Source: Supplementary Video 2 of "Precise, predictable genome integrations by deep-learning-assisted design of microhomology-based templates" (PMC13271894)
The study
The authors use CRISPR-Cas9 with donor DNA carrying short microhomology tandem repeats at its ends to insert DNA at chosen genomic sites, in human cells, Xenopus tropicalis embryos and mouse brain. In the frog, one target is h11, an intergenic site on chromosome 1 tested as a landing site for reporter transgenes.

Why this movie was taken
It follows a living F1 X. tropicalis, from a founder carrying pax8-CNS1:eGFP targeted to h11, as it develops. Green is eGFP driven by pax8-CNS1, a noncoding cis-regulatory element; it reports where that element is active. Single panel, one animal seen lengthwise, green channel only. The methods list a widefield and a confocal (Airyscan) microscope for live Xenopus time-lapses; which was used here is not stated. The opening frame has a 200 µm scale bar and a construct label. The last frame prints an h:m clock at 05:56; the frame interval is not given, and the clock may restart each day, so total duration is unsure.

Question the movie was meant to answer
Where is reporter fluorescence seen in this F1 animal, and does its pattern or brightness change during development?

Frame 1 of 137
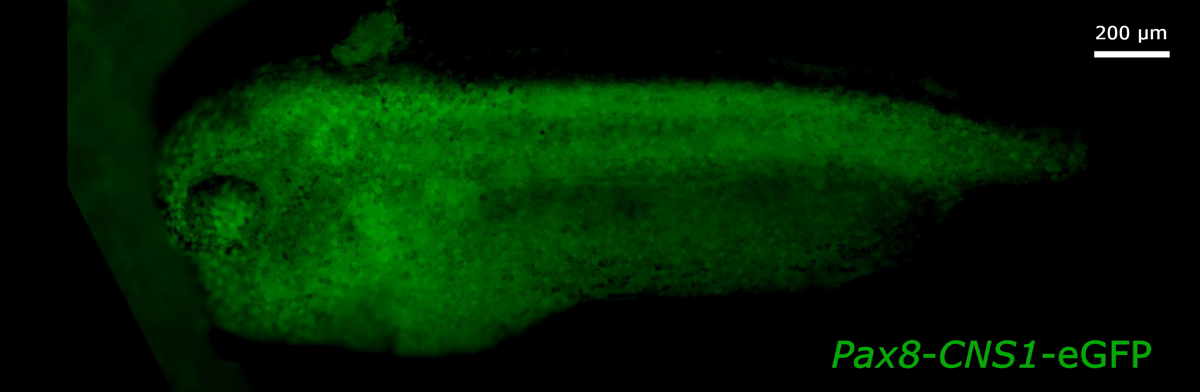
This is a living F1 *Xenopus tropicalis* tailbud embryo, with the head and eye at one end, a short tapering tail at the other and a yolk-rich belly beneath the axial tissues. Every cell that inherited the h11 insertion should carry pax8-CNS1:eGFP, but it should make eGFP only where its transcription factors engage the element. In other *Xenopus* work, pax8 itself marks the developing otic vesicle and the pronephros, the larval kidney. An isolated element need not reproduce the whole gene's pattern, because silencers and other enhancers normally restrict it. The movie asks where CNS1 is active at this landing site and whether that changes with development.

At the start no tissue stands out strongly. Fluorescence is broad over the head, the dorsal trunk and the tail, with modest local maxima at a small ring behind the eye, probably the otic vesicle, and in the branchial and anterior trunk region, where the pronephros may contribute. The ventral trunk is dimmer. Yolk autofluorescence, thick tissue and early low-level reporter could all add to this haze, so it is not proof of widespread CNS1 activity. The eye's dark rim fits pigment in the retinal epithelium absorbing light, with signal showing through the lens area.

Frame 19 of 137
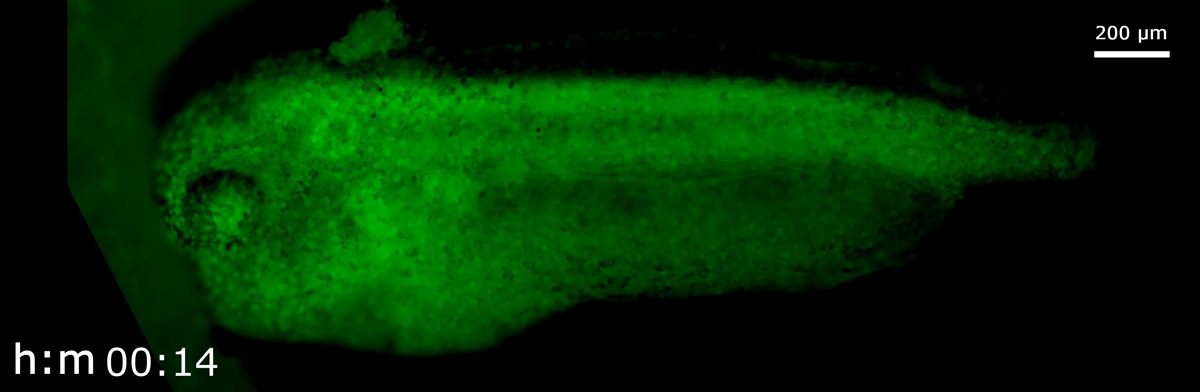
The embryo is still lengthening along its axis, while the reporter pattern is essentially unchanged. The clock reads only 14 minutes, and in that time the tail tip has reached roughly 20 µm further back and the angle between tail and posterior belly has become a little cleaner. Slow tailbud outgrowth fits this, probably with notochord and somite cells lengthening behind the tip as in other *Xenopus* embryos, though slight straightening or drift of the tail could contribute.

Head, anterior trunk and dorsal axis look slightly brighter, but so does the out-of-focus material beside the head, which argues for an overall intensity change more than new CNS1 activity. Making, folding and maturing eGFP usually takes tens of minutes or longer, so a real transcriptional response would barely show yet. The probable otic ring and the branchial/anterior trunk patch keep their places, and no new tissue has switched on visibly.

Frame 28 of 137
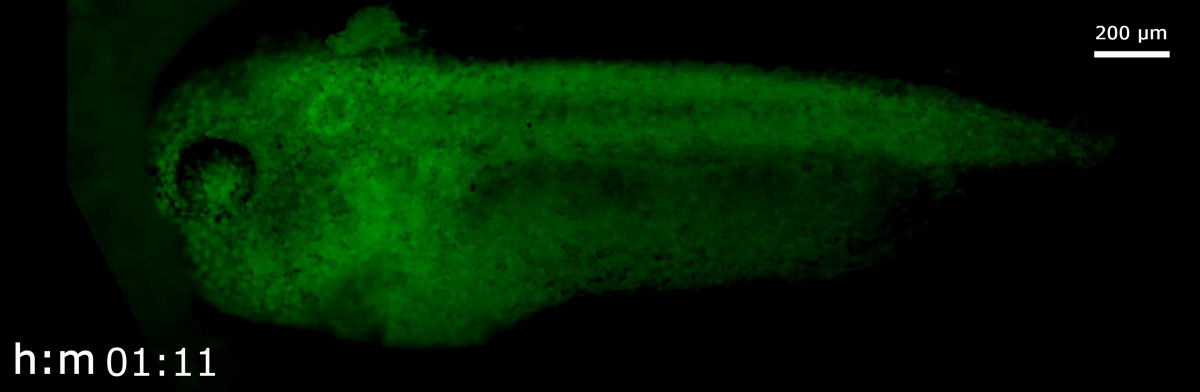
The embryo keeps lengthening, mainly through its hind trunk and tail, and its retinal pigment epithelium is filling with melanin. Over 57 minutes the tail tip advances steadily, by about 50-60 µm, while the anterior and middle trunk shift along the axis by only a few micrometres. Tissue between them is being stretched out, which drift of the whole animal would not do. The body also tilts, head upward, so straightening may add a little. Tailbud cells and elongating notochord and somites probably drive the extension, but they are not resolved here.

The eye changes from a patchy dark upper edge to a nearly continuous dark crescent. Melanin blocking light explains this better than loss of reporter.

CNS1 shows no clear new activity. Fluorescence steps down, up and sharply down again, with the haze beside the head changing alongside it; eGFP is too stable to follow such swings. The probable otic ring keeps about the same contrast with its surroundings throughout. A compact patch just below the anterior somites also persists, where the pronephros would lie, but it is not yet distinct enough to assign.

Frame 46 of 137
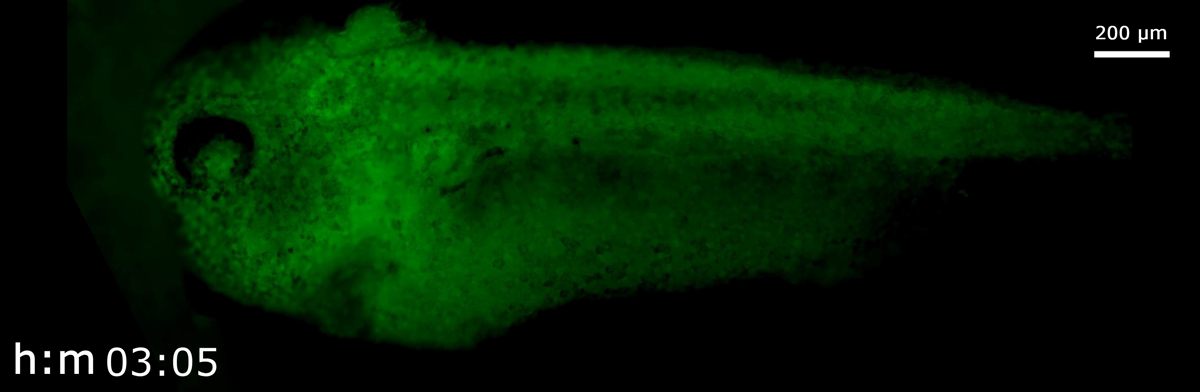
The embryo is building up pigment, while its kidney rudiment starts to take shape and CNS1 output shows no clear change. Just behind and below the anterior somites, a few small dark spots darken, a new one appears, and from about 02:37 two of them lengthen into streaks. These are probably neural-crest-derived melanophores filling with melanin and spreading or migrating over the flank, since melanin would block light from tissue beneath. The eye's dark rim also thickens, especially dorsally, consistent with melanin building up in the retinal pigment epithelium, so neither change means lost reporter.

The compact patch below the anterior somites now shows curved bands around darker gaps, which strengthens its assignment to pronephric tubules, a tissue where *pax8* is known to act. It gains definition without brightening relative to the branchial region. Stepwise rises and falls across the whole animal, strongest near 02:08, also affect the haze outside it. The probable otic ring persists.

The tail tip advances roughly 45 µm until about 02:01-02:08, then leaves the imaged field. Tissue just in front of it keeps moving out by about another 50 µm by 03:05, so the tail continues to lengthen.

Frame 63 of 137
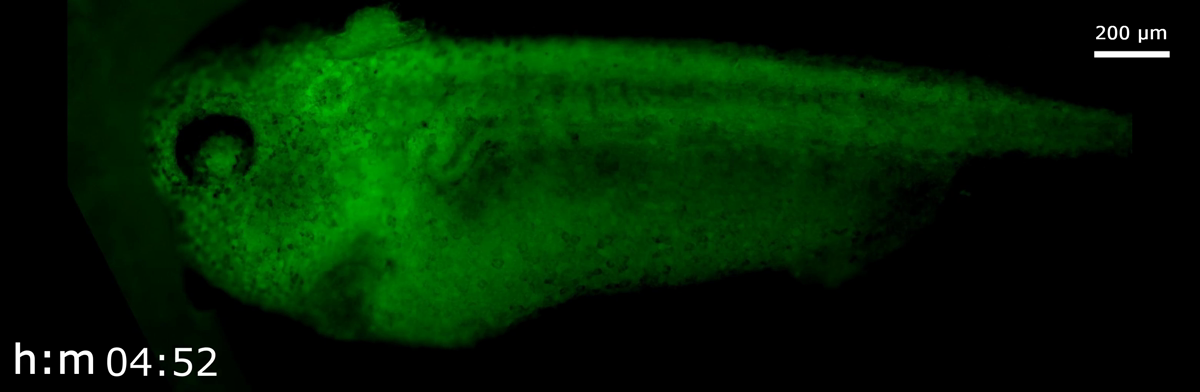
The pronephros is becoming a recognisable tubule. Below the anterior somites, the loose patch gradually resolves into two or three curved, roughly parallel bands separated by dark gaps, readable by about 03:48 and slightly clearer at the end. In other *Xenopus* work, *pax8* expression becomes restricted to the pronephric tubule as the kidney takes shape (PMC10551014), and the tubules lengthen and fold at such stages. Here the patch does not brighten relative to the branchial region, so tissue rearrangement and darker gaps explain the new detail better than a rise in CNS1 activity. The brief dimming of the whole animal at 04:02-04:10 is over by 04:17 and leaves the bands as they were.

The dark streaks beside these bands break up and fade as the tubules emerge. If they are melanophores, they probably moved away or changed shape, uncovering labelled tissue; some of the apparent gain would then be unmasking.

The probable otic ring keeps nearly the same contrast, its rim brighter than its centre, as expected if eGFP is in the vesicle epithelium rather than its lumen. The broad head and axial signal persists, so restriction of CNS1 is not yet shown. The tail tip is outside the imaged field, but tissue near the base of the tip moves about 50 µm further back while the trunk stays put, so elongation continues.

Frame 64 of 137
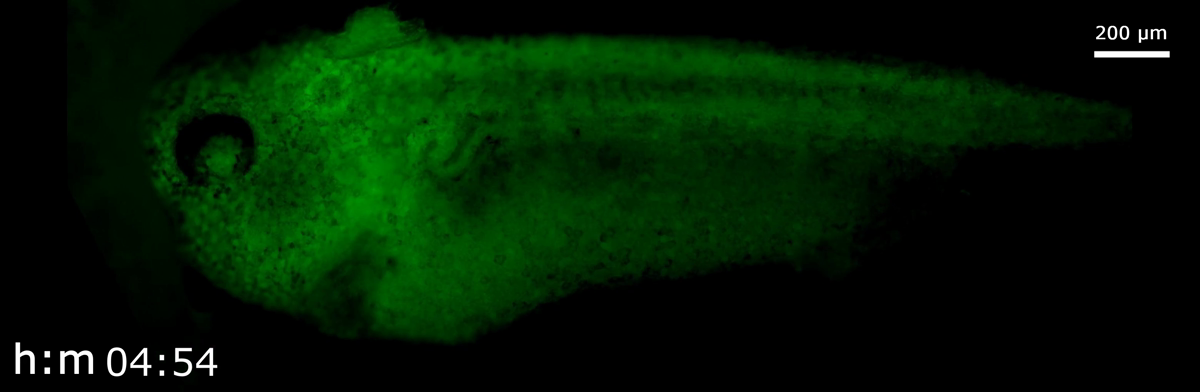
The embryo shows no developmental change over these two minutes, and CNS1 activity cannot be judged from the drop in brightness. Fluorescence falls together in the head, axis, pronephric region and belly, and the haze outside the head falls with it. Cells degrade eGFP far too slowly for such a loss, so a change in illumination or detection is the likelier cause, as in the earlier abrupt dimming.

The curved pronephric bands and the probable otic ring keep their shape and still stand out from their neighbours, so their relative pattern is intact. The hind belly and the tissue near the vent almost vanish only because they were already faint; this is not evidence that the reporter is becoming restricted to particular organs.

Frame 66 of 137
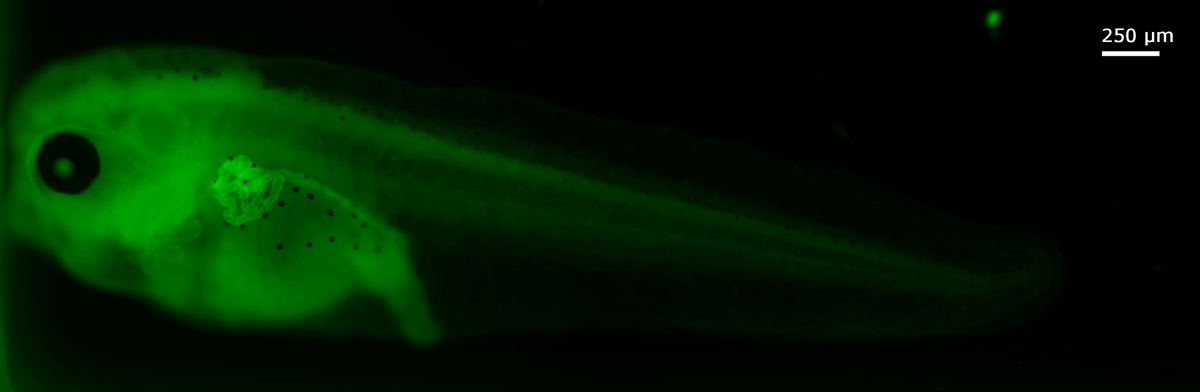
The animal is now a swimming-stage tadpole, and CNS1-driven eGFP stands out in its pronephros. This is a jump of unknown length, with no clock and new magnification, so the transition itself was not filmed. By the scale bars, the body is about 4.6 mm long against at least 2.6 mm before, with a finned tail and a projecting vent tube.

The few curved bands have become a compact knot of convoluted tubules about 0.3 mm across. This confirms the pronephric assignment. A thin labelled line leaves the knot and follows the upper belly edge toward the vent, as expected for the pronephric duct. Its contrast with neighbours suggests sustained CNS1 activity or accumulated eGFP, but absolute brightness is not comparable across the jump.

The otic vesicle has roughly doubled in width, but its wall is now only a faint outline. Head and gut remain diffusely bright, possibly from autofluorescence, so exclusive kidney activity is not shown. Sparse, compact melanophores dot the flank.

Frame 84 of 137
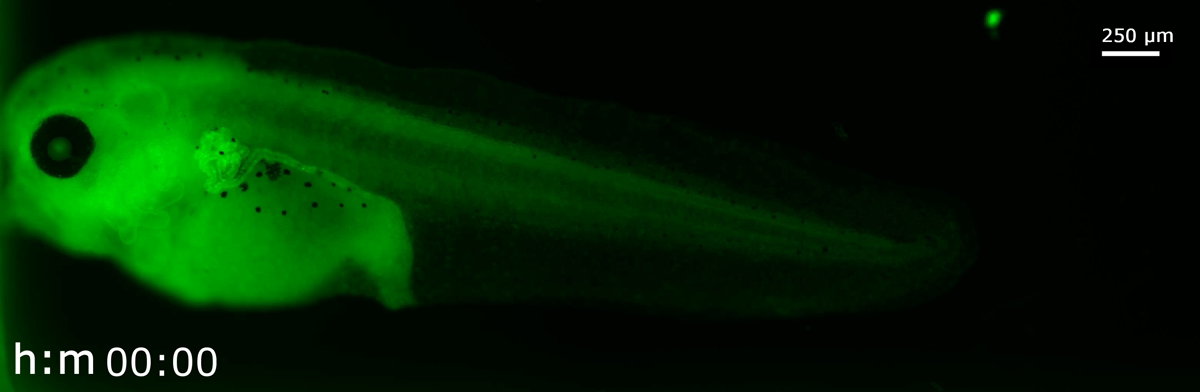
A time-lapse of the tadpole starts here at 00:00, and the animal is younger than in the unclocked picture. That picture matches an image 2 h 29 min into this same recording, so it was a preview, and the change shown here runs backward in development. The body is about 8% shorter from eye to tail tip, with a shorter-looking vent tube, because it has not yet lengthened; a slightly different pose may contribute.

CNS1-driven eGFP marks the pronephros and the thin duct running from it along the upper belly. The tubule knot already has its convoluted texture, but it is set in a bright haze: the branchial region is brighter overall than the knot. The tubules are therefore the clearest structured signal, not the brightest tissue. Yolk and tissue autofluorescence could supply much of the haze, so CNS1 activity in the head or belly cannot be claimed.

Thin-walled lobes below the branchial region, possibly external gills, are well exposed. Beneath the duct, one flank melanophore is spread into a broad, ragged patch and a few neighbours have ragged edges. Their melanosomes are probably dispersed through the cells.

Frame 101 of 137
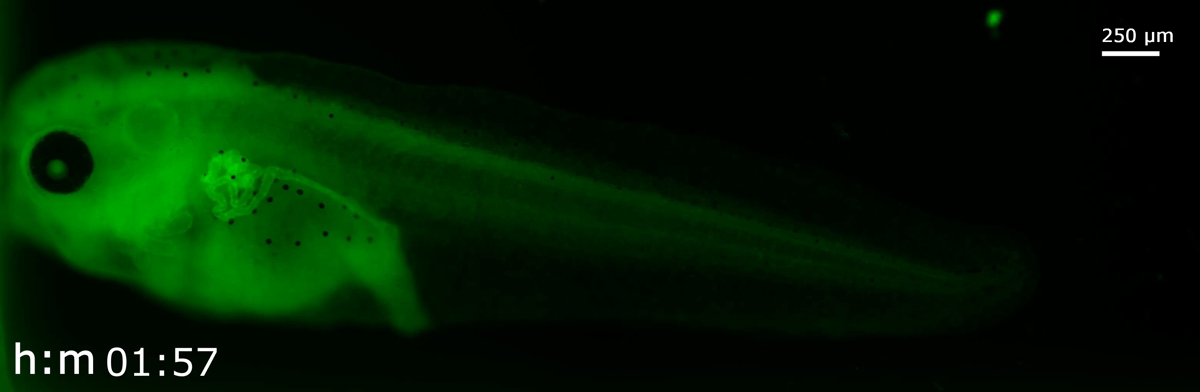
The flank melanophores pull in their pigment almost at once, while the pronephros keeps its eGFP as surrounding tissue dims. The broad dark patch beneath the duct contracts to a round dot between 00:00 and 00:07, and its ragged neighbours become compact too. At 01:02 a different cell, at the lower edge of the tubule knot, appears spread into a crescent in a single image; it is compact at 00:55 and again at 01:10. Rapid movement of melanosomes inward, and briefly outward in one cell, fits best. Aggregation across *X. laevis* tadpole skin took 20-30 minutes after cooling (PMC9889708), so these individual cells are fast; a passing pigmented object at 01:02 is less likely but not excluded.

Branchial region and belly dim by about a fifth over two hours, yet the tubule walls stay equally bright above their immediate surroundings. Loops and duct therefore stand out more without rising CNS1 activity; bleaching of autofluorescence or altered illumination could remove the haze. Paired bright edges around darker centres fit labelled tubule walls around open lumens. The otic vesicle remains only a faint outline.

Eye-to-tail length increases by about 7%, roughly 260 µm, and eye-to-pronephros distance by about 10%, while the eye barely enlarges. The flank also shifts abruptly at 01:50-01:57, so turning or straightening adds to any growth.

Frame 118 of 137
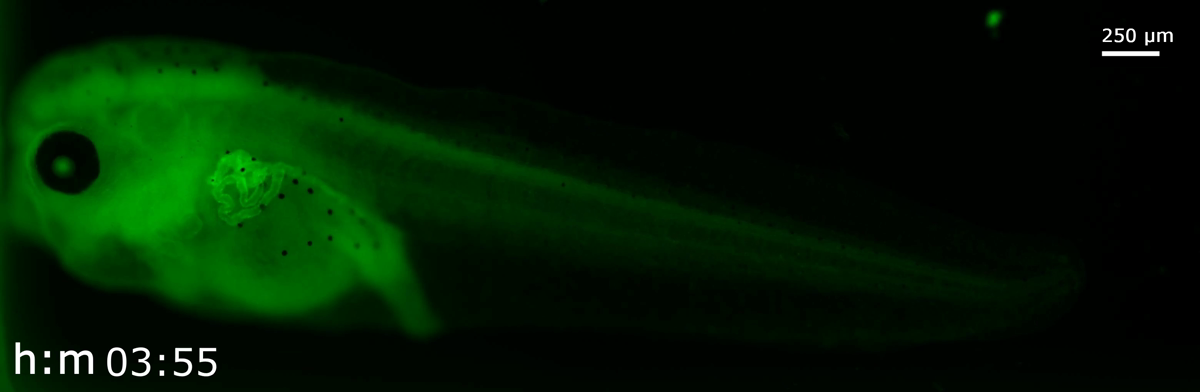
The pronephros keeps its eGFP while its looped tubules gradually separate in view: by 03:55 a meandering lower limb and several paired wall edges can be followed individually. The knot looks slightly wider and the darker gaps between loops larger. Tubule growth or lumen widening could contribute, helped perhaps by a small change of tilt. The duct is less distinct than at 01:57, more likely from tilt or focus than loss of CNS1 activity.

Eye-to-tail distance increases by about 4-5%, roughly 190 µm, while eye-to-pronephros distance ends only about 1% longer after a small rise and fall. The extension therefore lies mainly behind the kidney, as expected if trunk and tail are growing, and turning alone does not explain it.

The throat region below the gill-like lobes darkens, mostly by 02:37, probably where the heart and fluid-filled pericardial cavity lie. No reporter shut-off need be involved.

A bright band from the dorsal hindbrain region continues along the dorsal axis. In zebrafish many spinal interneurons express *pax8* (PMC2849013), so neural reporter is plausible, but autofluorescence is not excluded. The flank melanophores stay round, so their melanosomes remain aggregated.

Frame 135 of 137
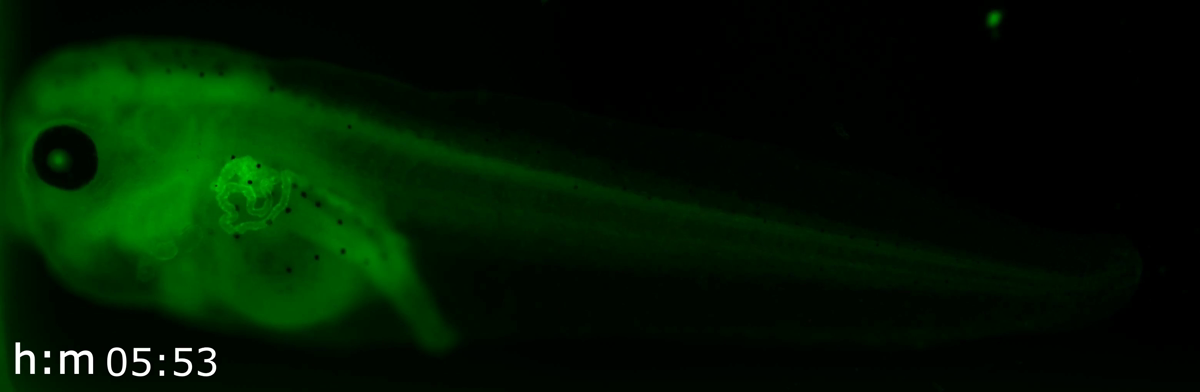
The pronephric tubules rearrange within a knot of nearly constant size. Between 04:35 and 05:53 the lower limb opens into a rounded arc around a widening dark gap, its paired walls staying sharp. That fits tubules lengthening and bending, though altered tilt may help. Their walls stay equally bright above their immediate surroundings while branchial region and belly dim further, by about 15% and 25%, so the kidney's share of the signal grows without proving rising CNS1 activity. The dorsal axial band persists.

The belly separates into a rounded mass with a darker centre and a thick band leading to the vent, probably the gut remodelling as yolk is used. This broad, probably hindgut band lies below the line of the duct, which is now blurred. Of the thin-rimmed lobes below the branchial region, the one nearest the kidney fades as another further forward sharpens. They are probably neighbouring gill lobes passing out of and into focus, not one lobe moving.

The tail tip advances steadily, adding about 6% to eye-to-tail length. Eye-to-pronephros distance rises similarly, so turning remains possible, but such sustained gain makes real growth likely. The flank melanosomes stay aggregated.

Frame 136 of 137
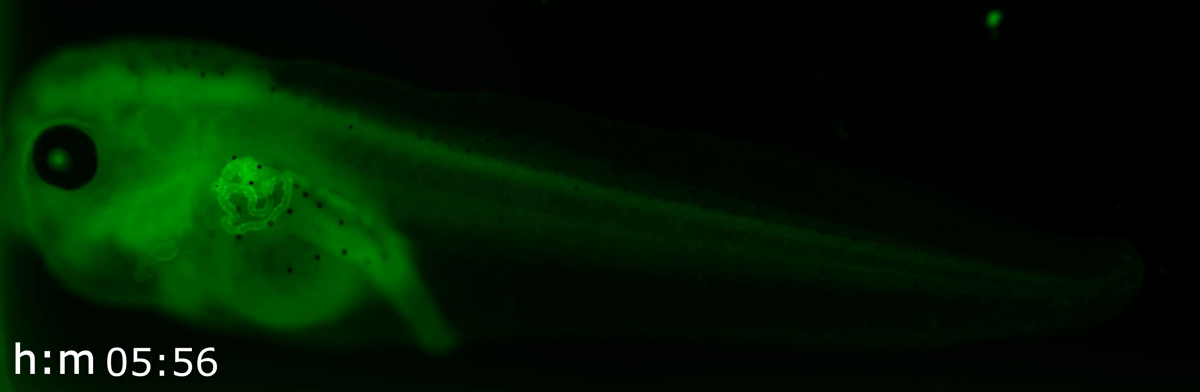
The tadpole does not visibly change over these three minutes. The pronephric tubules keep the same loops, wall spacing and eGFP, and the flank melanophores move with them by only a few micrometres. That shared shift fits drift or very slight body extension, not rearrangement of the kidney. It also means the opening of the lower limb seen earlier was slow, on the scale of tens of minutes to hours, as expected for epithelial growth and bending.

The clearest site of reporter in this F1 animal is therefore the pronephros, where paired, finely beaded walls around a darker core place eGFP in the tubule epithelium and match a known *pax8* tissue. Sustained CNS1 activity or long-lived eGFP could each maintain it. The kidney stands out more than in the embryo, but the movie does not show that CNS1 activity rose. Without an unlabelled sibling, the head, dorsal axis and gut signal remains unresolved between reporter and autofluorescence.

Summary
In this F1 *X. tropicalis*, the h11 reporter should make eGFP wherever transcription factors engage CNS1. In the tailbud embryo (first clock, 00:00 to 04:54), the signal was broad over head, trunk and axis, with a persistent ring that is probably the otic vesicle. The hind trunk and tail lengthened throughout, although the tip left the imaged field near 02:01-02:08. The eye's pigment rim darkened from the start, and small flank pigment spots became streaks from about 02:37, then faded. A patch below the anterior somites gradually resolved into curved bands, readable by about 03:48, as pronephric tubules took shape.

After an unfilmed gap, the animal is a swimming-stage tadpole with a labelled, convoluted pronephros. The unclocked image that introduces it is a preview from 02:29 of the second time-lapse. On that clock (00:00 to 05:56), flank melanosomes aggregated within about 7 minutes, the tubule loops opened and the gut reshaped. Tubule walls kept the same brightness above their surroundings while the haze in head and belly fell by roughly 40-50%. Eye-to-tail length rose about 18%, steadily enough that growth is likely, with some contribution from turning.

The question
The movie answers partly. It shows location well: the pronephric tubules carry the clearest local signal in the tadpole (frames 84, 101 and 136), with paired labelled walls around darker cores. The embryo instead shows diffuse signal, a probable otic ring and an emerging pronephric patch (frames 1, 46 and 63). The pattern therefore changes, with the kidney becoming distinct and the otic outline faint. Within each recording a rise in CNS1 activity is not supported: the embryonic patch sharpens without brightening relative to the branchial region, and tadpole tubules gain prominence because the haze fades. Between recordings, magnification changes and the transition was not filmed. The study's other movies support a kidney-specific role for the element: the same insertion labels tubules in an adult kidney, while a muscle promoter at h11 labels muscle. Without an unlabelled sibling, head, axis and gut signal could be autofluorescence. One animal cannot show how reproducible the pattern is.

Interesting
1. One spread flank melanophore contracted to a round dot within about 7 minutes of the start, and a different cell appeared spread in a single image at 01:02. Melanosome aggregation, perhaps in response to light, temperature or anaesthetic, is likely; the trigger is unknown. Image every few seconds, vary each factor separately, then test melatonin or α-MSH.

2. The lower limb of the pronephros opened into an arc between about 04:35 and 05:53 while the knot kept nearly the same size. Tubules may lengthen and bend within a confined space; confidence is moderate, because tilt could contribute. Three-dimensional imaging with a membrane marker would measure tubule length and lumen width.

3. A bright dorsal band runs from the hindbrain region along the axis. CNS1 may be active in neurons, as *pax8* is in zebrafish spinal cord (PMC2849013), but confidence is low. Compare non-transgenic siblings, stain sections for GFP and a neuronal marker, and detect *egfp* transcripts in situ. The same transcript assay, repeated across stages, would separate continuing CNS1 activity from long-lived eGFP in the kidney and ear.

